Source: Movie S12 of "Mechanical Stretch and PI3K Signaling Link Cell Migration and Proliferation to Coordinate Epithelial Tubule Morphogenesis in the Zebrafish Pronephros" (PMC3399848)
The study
The authors examine how collective migration of kidney tubule cells, cell stretch, cell proliferation and PI3K signalling relate to one another in living zebrafish larvae, using transgenic lines, drug treatments, tubule obstruction and a computer model.

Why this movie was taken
It belongs to a drug washout experiment. Larvae were kept in 30 µM LY294002, a PI3K inhibitor, from 30 hours post-fertilization until 3 days post-fertilization (dpf), when it was removed. Filming began immediately after removal and covers about 3 to 3.5 dpf. The ET11-9 transgenic line expresses GFP (green) in pronephric epithelium; the paper mostly uses it to mark the distal tubule. GFP-expressing skin cells served as stationary reference points in the authors' migration measurements. Larvae were anaesthetised and held in agarose. Single panel, head to the left; each frame is a flattened confocal stack, 20 min apart (caption: 43 frames; file: 42). No clock or scale bar; the exact tubule region filmed is not stated.

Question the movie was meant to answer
How, if at all, do the kidney tubule cells move after the inhibitor is removed, and does this change over time?

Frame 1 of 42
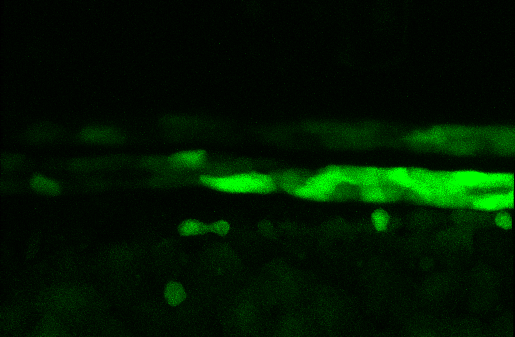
The pronephric tubule is a tube of epithelial cells enclosing a lumen that carries filtrate from the glomerulus, near the head, back to the cloaca. Earlier work showed that these cells migrate together toward the head while keeping the epithelium intact, and that this migration depends on luminal fluid flow. Because the tube's posterior end is anchored, headward movement should stretch distal cells, and new divisions could make up for the displaced cells. PI3K might connect stretch, division and movement. This larva developed for almost two days with PI3K inhibited, so removing the drug tests whether the cells can move, and whether movement changes as signalling presumably recovers.

At washout the tubule is a continuous cord. ET11-9 GFP is strong posteriorly and falls off toward the head in a patchy way, so single cells can serve as landmarks, including a bright, spindle-shaped cell near the expression boundary. Its elongation along the tube fits axial tension, but doesn't prove it. A dark slit between bright walls at the posterior end is probably lumen. The fainter parallel band may be the opposite tubule, deeper in the stack. Scattered round GFP-positive cells, probably skin, offer fixed references. One frame can't show whether the tubule is moving.

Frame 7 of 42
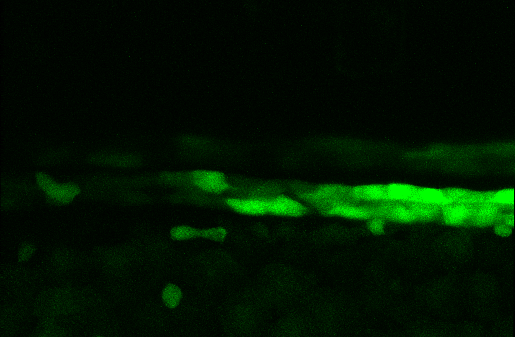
The tubule cells do move after washout, but backward: over about two hours they travel toward the cloaca, opposite to normal headward migration. The spindle-shaped cell and the brighter cells behind it advance together by roughly a third of that cell's length, slowly in the first hour and faster in the second, while the round and dumbbell-shaped skin cells hold nearly still or drift slightly headward. The tube slides as a connected epithelium, with neighbours keeping their order.

The frames don't show the cause. If the tissue was under axial tension, the anchored posterior end would pull cells back whenever forward traction fell. Lingering PI3K inhibition alone is a weak explanation, because two other larvae of this study still in the inhibitor show headward movement (after 24 h) or almost none (after 48 h), not retreat. Interrupted luminal flow could also do it: a mechanically obstructed tubule in the same study ran backward too. Both tubules also shift ventrally relative to the skin, so the trunk has probably rolled or deformed, and some axial displacement could be passive. In the deeper tubule, patches nearer the head begin to shift backward in the second hour while posterior ones hardly move. I see no clear division.

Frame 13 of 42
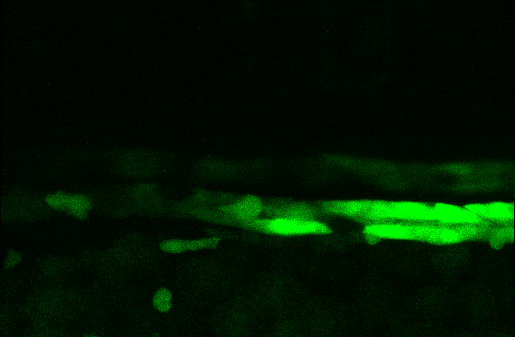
The tubule keeps retreating toward the cloaca, with no sign of headward migration about four hours after washout. Its cells slide past a skin cell lying against the ventral wall, which barely moves: the leading edge of the bright cells in that wall starts well headward of it and ends almost level with it. Retreat looks quickest early in this interval, then eases without stopping.

The ventral wall is not moving as a rigid rod. These bright cells outpace the spindle-shaped cell ahead of them, so the dark slit between them widens while the opposite wall stays continuous. A pull from the posterior end could stretch this segment, fitting recoil of a tube under tension; alternatively, rotation is exposing lumen or a GFP-poor cell.

Patches in the deeper tubule now also appear to shift backward, favouring a bilateral process, though continuing trunk deformation could contribute. PI3K recovery cannot be read from GFP, and I see no clear division.

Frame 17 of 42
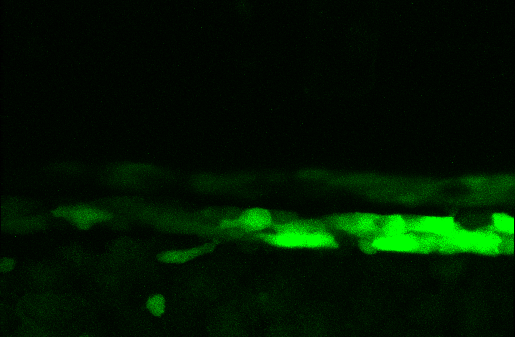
The nearer tubule is still retreating toward the cloaca more than five hours after washout, but slowly. The leading edge of the bright ventral cells, nearly level with the neighbouring skin cell before, now lies clearly posterior to it, while the skin cells drift slightly headward. The spindle-shaped cell moves back too, in a less even advance, and the slit behind it stops widening consistently. Stretch is therefore not building steadily there. The deeper tubule's retreat ends in this interval, and most of its patches turn slightly headward, so the two tubules are no longer in step and trunk movement alone can't explain both.

The new strain appears in the dorsal wall. Two bright cells that touched become separated by a rounded, GFP-poor gap, whose two sides move apart about equally: the posterior cell withdraws toward the cloaca and the anterior cell's rear edge withdraws toward the head. The ventral wall beneath stays continuous, so the tube as a whole has not broken. The neighbours could be contracting, or stretching a weakly expressing cell between them; a GFP-negative cell rounding up or pushing in would also part them symmetrically, and rotation could expose lumen. Without a membrane or nuclear marker, I can't call it a tear or a division.

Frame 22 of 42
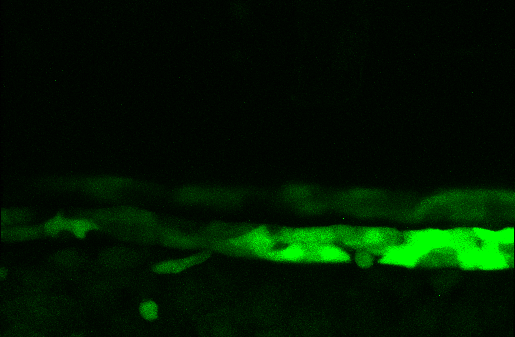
The nearer tubule's retreat is faltering about seven hours after washout, while the deeper tubule is already moving headward. The spindle-shaped cell's posterior tip still moves toward the cloaca at first, then nearly stops; its front stays put, so the cell appears longer. The leading edge of the bright ventral cells barely moves until late, and weakly expressing cells nearer the head drift headward with the skin. Patches in the deeper tubule advance headward clearly farther than the skin drifts, so the two sides are reversing at different times. Backward pull and forward traction may be approaching balance on the near side, but PI3K recovery remains a guess.

The dorsal gap was transient: bright cells close over it within about an hour, leaving a small dim spot, which argues against a lasting tear. A weakly GFP-positive dome then enlarges in the ventral wall. GFP in the spindle-shaped cell also resolves into two bright lobes joined by a dimmer neck. It did not round up first, as a dividing epithelial cell usually does, so a waist in one long cell or two overlapping cells is as likely as division. Cells may be rearranging, or the tubule may be rolling as both tubules keep shifting ventrally; a nuclear marker would be needed to tell.

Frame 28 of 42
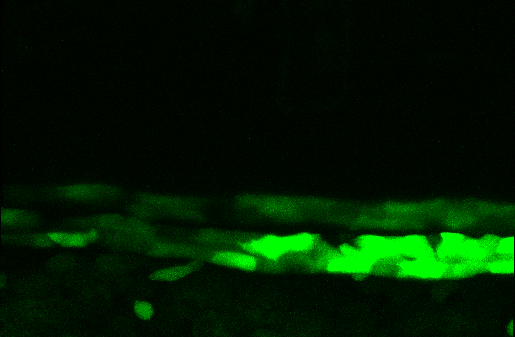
The nearer tubule has reversed and is now migrating toward the head. Between about seven and nine hours after washout, the leading edge of the bright ventral cells overtakes the skin cell it had retreated past. It barely moves for the first 40 minutes, then advances quickly and fairly steadily, roughly ten times farther overall than the skin drifts. The weakly expressing dome travels with its neighbours, so the epithelium moves as a group. The deeper tubule keeps advancing, so migration is now headward on both sides. Recovering PI3K activity could restore traction until it exceeds backward tension; the delay fits slow drug clearance or rebuilding of the motility machinery, but neither is measured.

Cells at the front rearrange as they reverse. The spindle-shaped cell's two lobes merge, and its bright GFP passes from the ventral side across to the dorsal side, leaving weakly expressing tissue below. Meanwhile the small cell that lay dorsally beside its front ends up ventral, leading the bright cells. The dome farther back stays ventral, so this looks like local neighbour exchange or twisting rather than rolling of the whole tube.

The irregular GFP-positive cell farther toward the head smooths its outline but hardly advances, so tissue between it and the bright cells is probably shortening or crowding. Notches open and close between dorsal cells. I see no clear division.

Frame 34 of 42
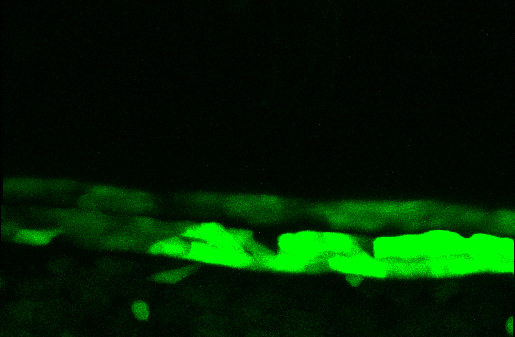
The tubule keeps migrating headward from about nine to eleven hours after washout, but its parts change speed differently. The small leading cell and the bright cells behind it travel roughly their own length or more, while skin cells barely move. In the second hour the small leading cell speeds up, whereas the large bright dorsal cells farther back slow to about two-thirds of their first-hour pace, so the front begins to pull ahead of the rear. The irregular cell farther toward the head now joins in, so motion extends into tissue that hardly advanced before. The bright cells still outpace it overall, so crowding between them continues. The deeper tubule also advances. This sustained, bilateral movement fits traction recovering as PI3K signalling presumably returns.

The cells also rearrange on the way. The leading bright dorsal cell sends a ventral extension across the tube within about 40 minutes, becomes compact, then resolves into two bright bands separated by a narrow cleft. It may be spreading around the lumen, or the tube may be rolling; division is possible but unproven without a nuclear marker. A deep GFP-poor notch opens behind it, yet the ventral wall stays continuous, so the epithelium probably remains intact.

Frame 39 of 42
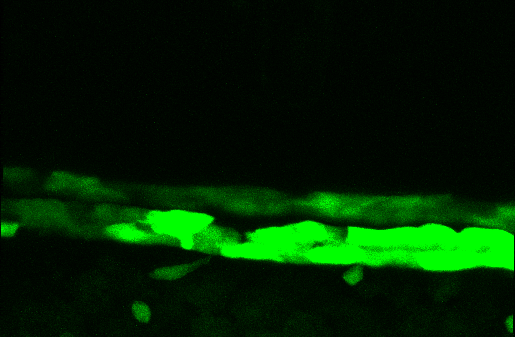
The tubule is still migrating headward nearly 13 hours after washout, now as a longer coupled stretch. The small leading cell and the irregular cell ahead of it advance almost equally, so crowding between them has largely stopped; the irregular cell is leaving the field. Skin cells barely move. The large bright dorsal cells farther back cover only about 60% of that distance, extending the lag that began in the previous hour. Leading cells pulling against a tube anchored posteriorly would produce such axial stretch. The deeper tubule shows the same gradient: its front patches advance while posterior ones come almost to rest. Both tubules shift slightly dorsally relative to the skin, so some trunk rolling probably continues.

The leading bright cell's two bands rejoin, weakening the division interpretation I left open. The cell then concentrates dorsally, and its ventral part narrows to a stalk, exposing weakly GFP-positive tissue behind it. It may be retracting that extension while changing neighbours, or rotating with the tube. The notch behind it narrows as the next bright cell advances. Farther back, a small round GFP-free hole appears in the dorsal wall in one frame and is gone 20 minutes later; a brief gap between cells or a GFP-negative cell could explain it. The epithelium remains continuous.

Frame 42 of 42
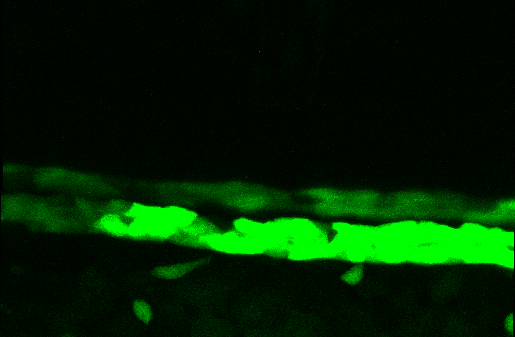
The tubule ends the movie still migrating headward, almost 14 hours after washout, but its front has slowed. The small leading cell moves at less than half its earlier rate over this last hour, while the large bright cells behind keep their pace and the bright ventral cell advances about twice as far as the leading cell, so the stretch that had built up between them shortens. Front patches in the deeper tubule still move headward, but those farther back hardly move; the irregular cell has left the field, and skin cells stay nearly still. A front that slows while followers close in could reflect building tension, resistance from tissue ahead or fluctuating traction, none of which is measured.

The leading bright cell's narrow stalk broadens until the cell again spans most of the tube. That weakens my earlier suggestion of a lasting retraction; reversible shape change or rolling fits better, as both tubules still shift dorsally. The long slit between the posterior walls largely disappears, perhaps from lumen narrowing, though rotation or GFP saturation could hide it.

Overall, the cells retreated, stalled, then migrated headward. This fits migration recovering as PI3K inhibition presumably lifts, but without a signalling readout or a matched unwashed larva here, causation remains inferred.

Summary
The pronephric tubule is a continuous epithelial tube anchored posteriorly. In earlier work its cells migrated together toward the head, depending on luminal flow. Here, after PI3K inhibitor washout, the tubule first moved the wrong way. From 0 to about 5.5 h the nearer tubule's cells retreated toward the cloaca, past nearly stationary skin cells, by about one length of its spindle-shaped cell. The deeper, probably opposite, tubule retreated too but turned headward first, at about 5 h. The nearer tubule stalled around 7 h, then reversed between about 7 and 9 h while cells at its front exchanged dorsal and ventral positions. Headward migration continued to the end at about 13.7 h, with the front outrunning the rear after about 10 h and slowing in the last hour. By about 11 h the front of the strongly GFP-positive region was back near its starting position relative to the skin, and by the end it lay well headward of it. The epithelium stayed connected throughout, and I saw no clear division. One model is a balance between forward traction and backward tension, with traction recovering as PI3K signalling returns; neither force nor signalling was measured.

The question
The movie answers the descriptive question clearly: the cells move, and their direction changes with time. Frames 1–17 show retreat toward the cloaca, frame 22 the stall, frame 28 headward movement past the skin cell, and frames 34–42 its continuation. Skin cells drift only modestly headward, so whole-larva drift cannot explain either phase. Trunk rolling may distort the early distances, but the two tubules reverse about two hours apart, which one shared trunk movement would not produce. Whether PI3K recovery causes the reversal is answered only partly. Other larvae of the study help: after 24 h in the inhibitor the tubule still moved headward, after 48 h it hardly moved, and in neither did it retreat like this; one filmed from 6 h after removal was already moving headward. The timing therefore fits a reversible block of migration, but the retreat itself is not simply the inhibited state. The movie has no signalling or flow readout, those larvae are not matched in stage and tubule region, and it shows one animal.

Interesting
1. The tubule retreats before it advances, on both sides. Stored axial tension may pull cells back when traction is weak, but continued inhibition did not cause retreat in the other larvae. A passing loss of luminal flow is a real alternative, since a mechanically obstructed tubule in the same study also ran backward. I am confident of the retreat, but not of its cause. Filming dye flow through the lumen during washout, and laser-cutting the tubule to measure recoil, would separate these.

2. Cells change shape and position without breaking the tube. GFP-poor gaps open and close within about an hour while the opposite wall stays continuous, and at the reversal bright GFP at the front passes from the ventral to the dorsal side while a small dorsal cell becomes ventral. The epithelium may exchange neighbours or twist locally as it changes direction. I am moderately sure the gaps and the exchange are real, but rolling could contribute. Mosaic membrane and nuclear labels with a lumen dye would distinguish these and reveal divisions.

3. Nearer-tubule GFP becomes much brighter and more saturated by the end, while a skin cell brightens by about a third and the deeper tubule changes little. A larva kept in the inhibitor for 24 h and filmed without washout also grew more saturated, so brightening need not report PI3K recovery. Expression may rise with maturation, or cells may compact or move closer to the objective. My confidence in a true expression increase is low. Unsaturated imaging with a ubiquitous second fluorophore, with and without washout, would test it.

